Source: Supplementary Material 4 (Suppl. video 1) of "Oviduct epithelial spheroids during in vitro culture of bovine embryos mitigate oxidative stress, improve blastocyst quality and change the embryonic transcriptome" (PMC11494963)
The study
The authors make oviduct epithelial spheroids (OES) from cow oviducts and culture bovine embryos made by in vitro fertilization with or without them, for 4 or 7 days, under 5% or 20% oxygen. They then compare embryo development, blastocyst cell number and gene expression.

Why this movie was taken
It documents the spheroids themselves, after selection and before they are placed with presumptive zygotes. Fragments of mucosa from the isthmus of oviducts collected near ovulation were cultured for 72 h in M199 medium at 38.8 °C, forming floating spheroids with a cavity. Those 100 to 200 µm in diameter and homogeneous in shape and size were among those picked under a stereomicroscope. No embryos are described in this movie. It is a single transmitted-light view; no stain or fluorescent marker is mentioned. The instrument used for filming, frame interval, total duration and scale bar are not given; the spheroid diameter is the only size guide.

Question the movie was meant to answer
What do the selected spheroids look like, and what, if anything, do they do over time in culture?

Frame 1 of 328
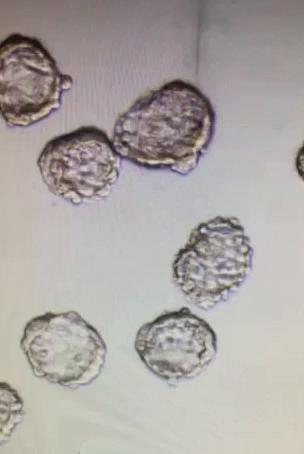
Each floating body is an oviduct epithelial spheroid, a fragment of isthmic mucosa whose epithelial sheet has closed on itself around a cavity during 72 h in culture. In the cow oviduct this epithelium combines ciliated cells, whose beating helps move fluid, gametes and embryos, with secretory cells that release proteins and other factors into the lumen. In other work, such vesicles usually carry their apical, ciliated face outward, so their cilia and secretions would meet the medium, and later the embryo, directly. The study asks whether that contact improves embryo development; this movie asks first what the selected spheroids do by themselves.

At the start, the spheroids look intact and compact. Several have a continuous refractile rim around a paler centre, consistent with a cell layer enclosing fluid, whereas the cobbled one shows individual cells bulging from its surface. The rounded knobs along the margins are probably protruding cells or cells being shed. Most are round to oval, and two touch without any clear sign of having fused. Individual cilia are not resolved and a single frame cannot show beating, so turning or drifting of whole spheroids would be the first indirect sign of ciliary activity, once passive flow is excluded.

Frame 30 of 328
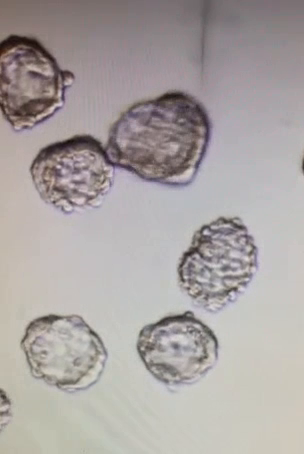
The largest spheroid is turning, the first sign here that beating cilia on its outer face are pushing against the medium. The cell pattern on its surface keeps changing, the row of cells near its neighbour is lost from view, and the bulge on its lower margin merges into a smooth corner. This fits a lopsided body rolling partly out of the image plane better than a wall changing shape, although some deformation can't be excluded.

Its smaller partner keeps nearly the same cell pattern but shifts with it, and the two stay in contact. They may be held by a weak adhesion that acts as a pivot, or the larger one may simply be pushing or dragging the other.

The other spheroids turn too, more slowly and mostly within the image plane. The uppermost and the cobbled ones swing about 6° and 4° counter-clockwise, while the pale one and its lower neighbour swing about 5° clockwise. Opposite senses can't come from one uniform current or from a rotating view, so each probably has its own net ciliary torque, though flow stirred up by neighbours could contribute. Spheroids probably differ in the number or alignment of their ciliated cells: where thrusts nearly cancel, active cilia would produce little turning.

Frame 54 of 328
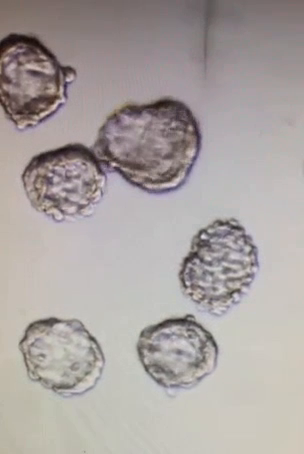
The largest spheroid keeps rolling, so the drive is sustained rather than a single nudge, as expected if many cilia are beating together on its outer face. Its surface pattern changes gradually while its lower corner rounds off and a shallow dent appears along its upper margin. The dent is probably a fold of the epithelial sheet turning into profile; a flexing wall is possible but less likely with such gradual change.

The roller and its smaller partner also travel together, by roughly a tenth of the smaller one's diameter, toward the partner's side. The partner keeps its cell pattern, so it is being carried more than spun. Their contact now looks like a narrow bridge, which favours a tether of cells or mucus over simple touching, though the direction of travel also fits pushing.

The other spheroids travel less, but each continues its slow turn by another 3 to 5°, in the same sense as before. The uppermost and cobbled ones still go one way while the pale one and its lower neighbour go the other. Such steady, opposed turning again argues against a shared current and suggests cilia at work on them too, with weaker or nearly balanced thrust.

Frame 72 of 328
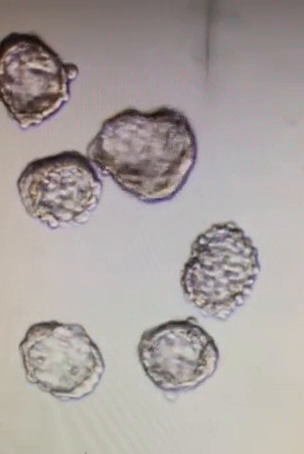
The largest spheroid keeps rolling slowly, and its cilia are probably still supplying a steady torque. New surface comes into profile: the dent in its upper margin deepens into a notch between two lobes, the opposite end becomes more tapered, and a clear, rounded bulge emerges beside the partner. The notch deepens gradually without rebounding, and the spheroid's outline barely changes in overall size. That supports a fold in the epithelial sheet turning into view, rather than a contraction or a cavity losing its fluid, though a local inward buckle can't be ruled out.

The pair again travels as a unit toward the partner's side, with almost constant spacing, while the partner keeps its cell pattern. A tether at the contact would explain how one body rolls yet carries the other, but pushing would look similar here.

The remaining spheroids keep up their small turns, 2 to 4° each and still in opposite senses. The three lowest also share a slight drift away from the uppermost one. Faint background marks don't follow that drift, so it is more likely weak common flow than movement of the view. The pair travels farther than this, so most of its drift is its own.

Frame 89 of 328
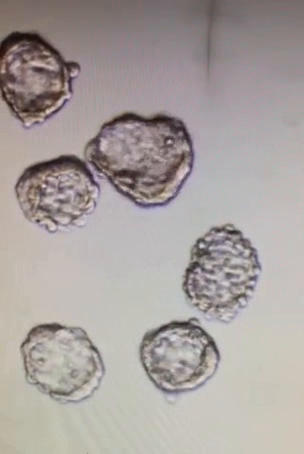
The largest spheroid rolls only slightly over this interval, its surface pattern changing much less from frame to frame than at the start, so its cilia are probably turning it more slowly. It also swings a few degrees clockwise within the image plane. A small, round, refractile body, faintly visible on the far lobe before, becomes crisp and moves with the surface, so it is probably a protruding or attached cell that the roll is bringing into better focus. The notch in the upper margin stops deepening and becomes a little shallower, while overall size holds. This fits a fold passing through profile better than a progressive inward collapse, although a slow flex of the wall remains possible.

The pair again drifts slightly toward the partner's side, also moving away from the spheroid above it, with the partner's cell pattern unchanged. Their contact begins to part: a pale strip opens between the facing margins, bridged only by small bright cells on the roller's flank. Pushing across a broad contact is therefore becoming less likely, while a fine strand or shared flow could still keep them together.

The cobbled and pale spheroids turn another 3 to 4° in opposite senses, and the uppermost and lower ones about 1°, so slow independent turning continues.

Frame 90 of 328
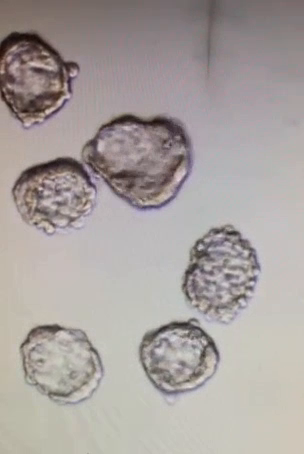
The largest spheroid and its partner advance together toward the partner's side, while the larger one probably keeps turning slowly under its cilia. The uppermost spheroid, close by, holds its place, so the advance isn't simply a moving view. The partner's cell pattern is unchanged, and the pale strip between the facing margins is a little clearer, so little direct contact is left to carry it.

The largest body's surface turns soft all at once, most of all on its far lobe, and the small refractile body there loses its bright centre, while the other spheroids change little. Such a sudden loss across one body is more likely a lapse of recorded detail than the lobe tilting out of focus, so it says nothing new about the refractile body. The notch and overall size hold, giving no sign of contraction.

This single step is large relative to the earlier drift, but the recording renews its detail only about every sixth frame, so I wouldn't infer faster ciliary beating.

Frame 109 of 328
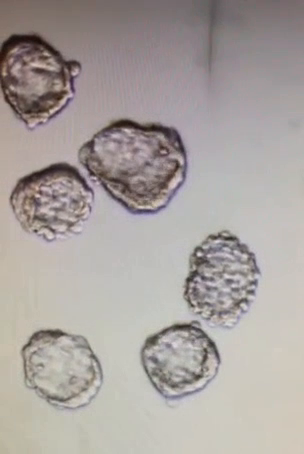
The largest spheroid keeps rolling slowly, presumably under sustained ciliary thrust, though no cilia are resolved. Its upper notch has shallowed almost to a flat margin, the far shoulder has become more angular, and a crease beneath the refractile body stands out near the far margin. Size holds and nothing rebounds, so a fold rotating out of profile remains more likely than a wall relaxing, though slow flexing isn't excluded. The refractile body is crisp again and moves with the surface, as an attached cell or trapped debris would.

The pair still gains slightly toward the partner's side, but the two have now parted: a narrow clear strip separates the facing margins, with small bright cells on the roller's flank inside it. As contact is lost the partner begins to turn about 4° counter-clockwise, opposite to the roller. Freed from contact, it may be driven by its own cilia or by the roller's flow.

The uppermost, cobbled and pale spheroids each turn a further 3 to 4°. The cobbled one and its lower neighbour, previously apart, close almost all the gap between them, and the lower one's margin draws into a corner as it tilts. Weak thrust or flow between neighbours could bring them together; no joining of the two is visible.

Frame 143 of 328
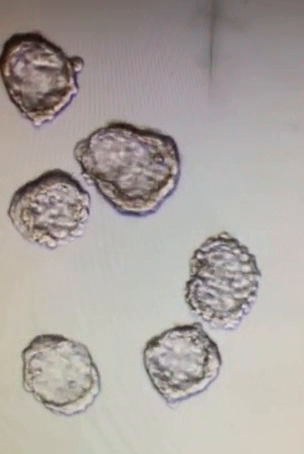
The largest spheroid keeps turning, presumably still driven by its cilia, though its roll has slowed and much of its motion is now a clockwise swing of about 6° within the image plane. The refractile body travels with its surface, moving down the face and away from the far upper shoulder, which rounds off. Meanwhile, the bulge nearest the partner stands out and a fold beside the gap comes into profile. Overall size holds and the changes run steadily without rebound, as expected of rotation rather than contraction.

The partner turns about 8° the other way, so the facing flanks of the two move in the same direction, like meshing gears with fluid between them. The gap stays open and narrow, with no resolved bridge. Flow driven by the roller's cilia could turn the partner, or the partner's own cilia could; a tether acting as a pivot is now hard to support.

The uppermost and pale spheroids continue their opposite turns by about 4° each. The cobbled one nearly stops turning and shows a clearer side notch, while its lower neighbour becomes more pointed, as a lopsided body tilting into a new profile would. Their unequal motion doesn't fit movement of the view.

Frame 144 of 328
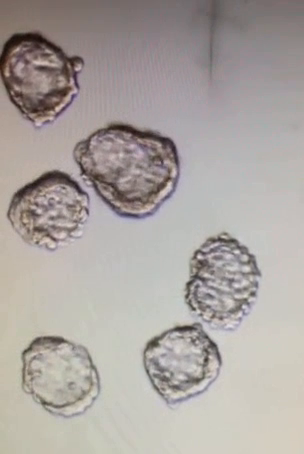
The largest spheroid and its partner advance slightly together, away from the uppermost spheroid, as expected if ciliary thrust is still moving the pair. The uppermost spheroid hardly moves, so this isn't simply a shift of the view, but the lower spheroid on the partner's side moves by a similar small amount, so local flow or uneven recording of the motion could contribute. I wouldn't infer a burst of ciliary activity from a single step.

The partner's small counter-clockwise turn and the roller's smaller clockwise one continue, without a measurable roll out of the plane. The fold beside the partner, the surface cells and the overall size all hold, and the refractile body only loses a little crispness.

A narrow clear gap still separates the facing margins, with small protruding cells or debris in it and no resolved bridge. A fine mucus strand remains possible, but hydrodynamic coupling between close neighbours could also keep them travelling together.

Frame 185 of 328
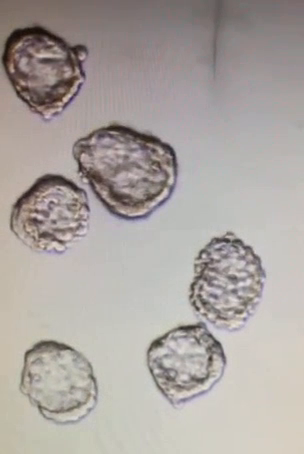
Cilia are probably driving several spheroids, not just the largest one. The pale spheroid below the pair turns about 8° clockwise, its surface pits and its pale outer crescent swinging round together and the crescent widening as it also tilts, while overall size holds. The uppermost spheroid turns about 6° the other way, its attached knob and pointed lower end moving as one, and shifts away from the pair. The cobbled spheroid and its lower neighbour barely turn here.

The largest keeps turning slowly, its far shoulder rounding and its body becoming more tapered. Its partner turns faster now, about 12° counter-clockwise within the image plane, with its outline carried round along with its surface cells, so this is rotation rather than the cells rearranging. The narrow gap between them stays open while their facing flanks move the same way. Fluid coupling to the roller fits this, and the partner's own cilia could produce it too; an unseen strand is not needed.

Neighbours turn by different amounts and in different senses, which fits individual thrust better than movement of the view, but mutual flow or convection could still contribute.

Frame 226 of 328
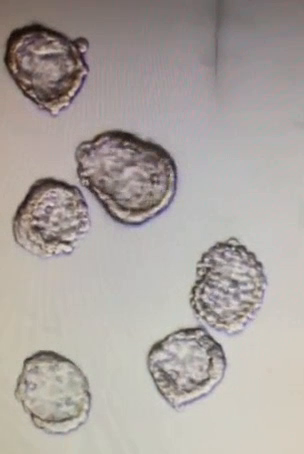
Several spheroids keep turning, probably each under its own cilia. The largest still rolls slowly: a small cell or debris spot on its face is carried steadily down toward the lower margin, and the pale rim there broadens into a crescent while the lobe beside the partner separates into clearer bulges. Surface features and rim change together without rebound while length and width hold, supporting rotation over contraction.

The uppermost spheroid continues its in-plane turn by about 6°, its knob rising as its pointed end swings toward the pair's far side. It moves away as the pair moves in the opposite direction, so their gap widens. The pale spheroid travels farthest and turns about 7° the other way. Most others share a small shift with the pair that faint background marks do not follow, so part of that drift is probably weak common flow.

The partner turns another 13° counter-clockwise within the image plane, its surface cells and marginal indentation going round together. This is the largest turn of any spheroid in this interval, and it happens across a narrow open gap from the roller, so neither fusion nor a tether is evident. Flow in that gap or the partner's own cilia could supply the torque.

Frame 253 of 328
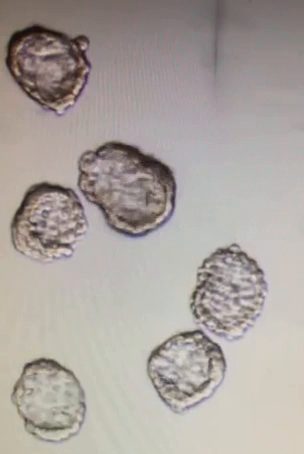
The largest spheroid rolls faster again, probably still under sustained ciliary thrust, and exposes a waist between two lobes. The notch returns to its upper margin while the side facing the partner becomes concave, and the end bulge rounds out. Its length is unchanged while its width shrinks slightly, as when an uneven, somewhat flattened body rolls about its long axis. These changes build gradually, more visibly late in the interval. A groove in a folded epithelial sheet turning into profile would explain both indentations, and the notch's return after flattening suggests another grooved face coming round, though indentation on both sides makes some wall flexing harder to dismiss.

The roller moves farther than its neighbours, sliding past the partner rather than carrying it, with the narrow gap preserved. That weakens the idea of a tight tether. The partner's counter-clockwise turn slows to about 5°.

The uppermost spheroid continues its small in-plane turn, its pointed end swinging farther than its body moves. The pale one drifts outward and turns about 7° the other way, whereas the cobbled and lower angular spheroids mainly share a small displacement, as weak common flow would produce; the lower one also swings about 4°.

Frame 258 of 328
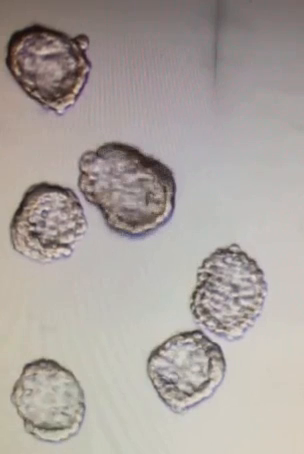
The spheroids hardly change over this short interval, and nothing in it suggests a fast contraction. The largest one keeps its waist, its end bulges and the narrow gap to its partner. Its upper notch looks slightly softer, but so does the whole shaded margin, which turns grainy only at the end. That is more likely a brief loss of recorded detail than tilting, a relaxing wall or a fringe of cilia coming into view.

This stillness carries little weight, because the recording renews its detail only about every sixth frame and these frames fall between two renewals. Slow turning, or a slow flex of the wall, would look equally still. A groove carried round by rotation still explains the earlier indentations best, since surface cells and outline moved together then.

The partner and the uppermost spheroid shift by barely detectable amounts and keep their cell patterns, while the others essentially hold their places. Nothing here shows whether ciliary activity has changed.

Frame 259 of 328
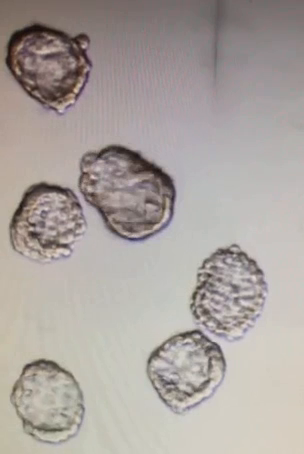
The largest spheroid has moved farther from the uppermost one, with its broad far lobe shifting more than the round bulge beside the partner. That looks like a swing of about 4° about its partner-side end combined with rolling, as uneven ciliary thrust on a lopsided body could produce. Its upper notch is shallower, while the concavity facing the partner and the overall size nearly hold, so a fold turning out of profile remains likelier than contraction. Straight creases also stand out across its face, but their blocky edges may belong to the recording rather than to folds in the epithelium.

The grainy margin clears in the same step, so the shift is probably motion built up over several frames and recorded at once, not a ciliary burst or a twitch.

The uppermost spheroid and the partner hardly move and keep their cell patterns, so the displacement belongs mainly to the largest body. The gap to the partner persists, without a visible tether.

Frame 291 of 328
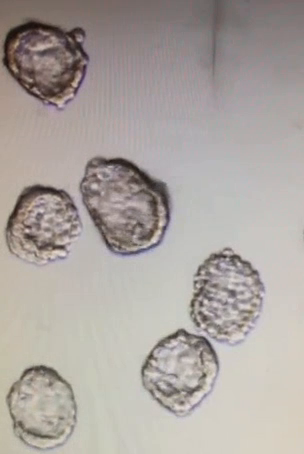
The largest spheroid goes on rolling, most likely under ciliary thrust, and its waist now turns out of view. The concave side facing the partner straightens, and one of the bulges there moves inward onto the face as a bright-centred cell, while the face creases give way to a new pattern. A soft, unfocused shoulder emerges late on the far upper margin. Surface landmarks and outline change together while length and width hold, so the waist was probably a groove seen in profile.

The roller moves away from the uppermost spheroid and its long axis swings about 12° clockwise, carrying its end bulges up from the partner's side. The gap to the partner begins to open out, and the partner, now more separate, has almost stopped turning. That fits a partner turned mainly by flow across the narrow gap, though its own cilia may simply have lost net torque.

The lower angular spheroid turns about 15° counter-clockwise, its upper point shifting away from the cobbled neighbour, much faster than before. Its own cilia could drive this, but neighbours' flow could too. The pale spheroid turns about 9° clockwise. The others spread apart slightly, which movement of the view alone doesn't explain.

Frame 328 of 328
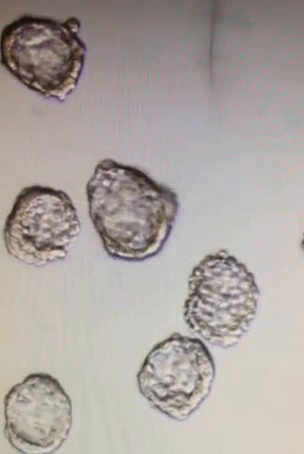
The largest spheroid keeps rolling, most likely under sustained ciliary thrust, and brings another lobe of its folded wall into view. The soft shoulder at its far upper margin grows steadily into a paler, rounded lobe, set off by a notch from the rim crescent. Meanwhile, a bright-centred cell on the face travels toward the lower margin, and the whole body swings a further 9° or less clockwise. A lobe that starts out of focus and arrives as surface landmarks move fits rotation better than rapid outgrowth, though some wall flexing remains possible.

The gap to the partner widens clearly while the partner hardly turns. Any coupling that once let the two travel together was therefore loose and temporary.

The pale spheroid makes the largest turn, about 13° clockwise, and drifts toward the edge of view, while the uppermost turns about 6° the other way. The lower angular spheroid's face creases rearrange, suggesting that it is still tilting. The spheroids spread farther apart without enlarging, so magnification doesn't explain it, but weak flow could contribute. By the end none has visibly fused or collapsed. Sustained turning is strong but indirect evidence of active outward-facing cilia, which are never resolved.

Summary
Oviduct epithelium combines ciliated and secretory cells. In these isthmic spheroids the sheet encloses a cavity. In similar bovine isthmic spheroids the ciliated apical face points outward and about 25% of cells are ciliated [PMC10293210]. Unbalanced ciliary thrust would then turn or move the whole body. Elapsed times are unknown, so timing is by frame.

All six fully visible spheroids turn, each at its own pace and in two opposite senses. The largest rolls out of the image plane, fast at first, slowest around frames 120 to 190 and faster again near 250 to 275, and its long axis swings clockwise within the plane, about 50° after frame 72. The pale one turns clockwise by about 70° and drifts outward. The uppermost turns counter-clockwise by about 45°. The cobbled one turns about 20° by frame 109, then nearly stops. The lower angular one turns about 12° one way by frame 90, tilts to a pointed profile, then turns back, fastest between frames 253 and 291.

The largest spheroid touches its partner until about frame 80 and a clear gap has opened by 109. The partner then turns about 45° opposite to the roller, mostly by frame 253, and almost stops as the gap widens.

Background marks shift only sideways, so some shared sideways movement probably belongs to the view but the turning does not. Similar bright lower rims on several bodies suggest shading, so rim brightness alone says little about anatomy.

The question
The movie answers it partly. The selected spheroids are compact and mostly round to oval, with a refractile rim around a paler centre or a cobbled surface of bulging cells (frame 1). Over time they turn and drift slowly and separately (frames 1, 90, 144, 226, 291, 328). None visibly fuses, collapses, attaches or grows.

Sustained turning in opposite senses is good indirect evidence of beating cilia facing outward. In human nasal spheroids, ciliary movement spins some healthy spheroids about their own axis while others beat without rotating [PMC5364668]. Cilia are never resolved here, however, and weak flow probably adds drift. Without a clock or scale, neither speed nor size can be measured, and a cavity is suggested rather than proved.

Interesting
1. The partner starts turning as contact is lost, opposite to the roller, and nearly stops as the gap opens. Facing flanks move the same way, so the roller's flow may turn it like a gear; its own cilia are the alternative. I am confident of the motion, not its cause. Tracer beads in the gap, and moving the partner away, would test it. Such local flow could also mix the medium around embryos.

2. The largest spheroid repeatedly shows notches and lobes (frames 89, 253, 328). Its length holds while its width falls by about 14% between frames 72 and 275, as if a flattened, folded body were rolling about its long axis. Slow wall flexing is less likely; I am moderately confident. Time-lapse confocal imaging with a membrane dye would separate folds from deformation, and blocking ciliary dynein should stop the turning.

3. The cobbled spheroid keeps bulging surface cells, turns early, then almost stops when close to its lower neighbour. Proximity may restrain it, or it may have fewer or poorly aligned cilia, or be extruding damaged cells. This is a guess from one spheroid. High-speed imaging of beating, then acetylated-tubulin, OVGP1 and cleaved-caspase-3 staining, compared with turning across many spheroids, would distinguish these.

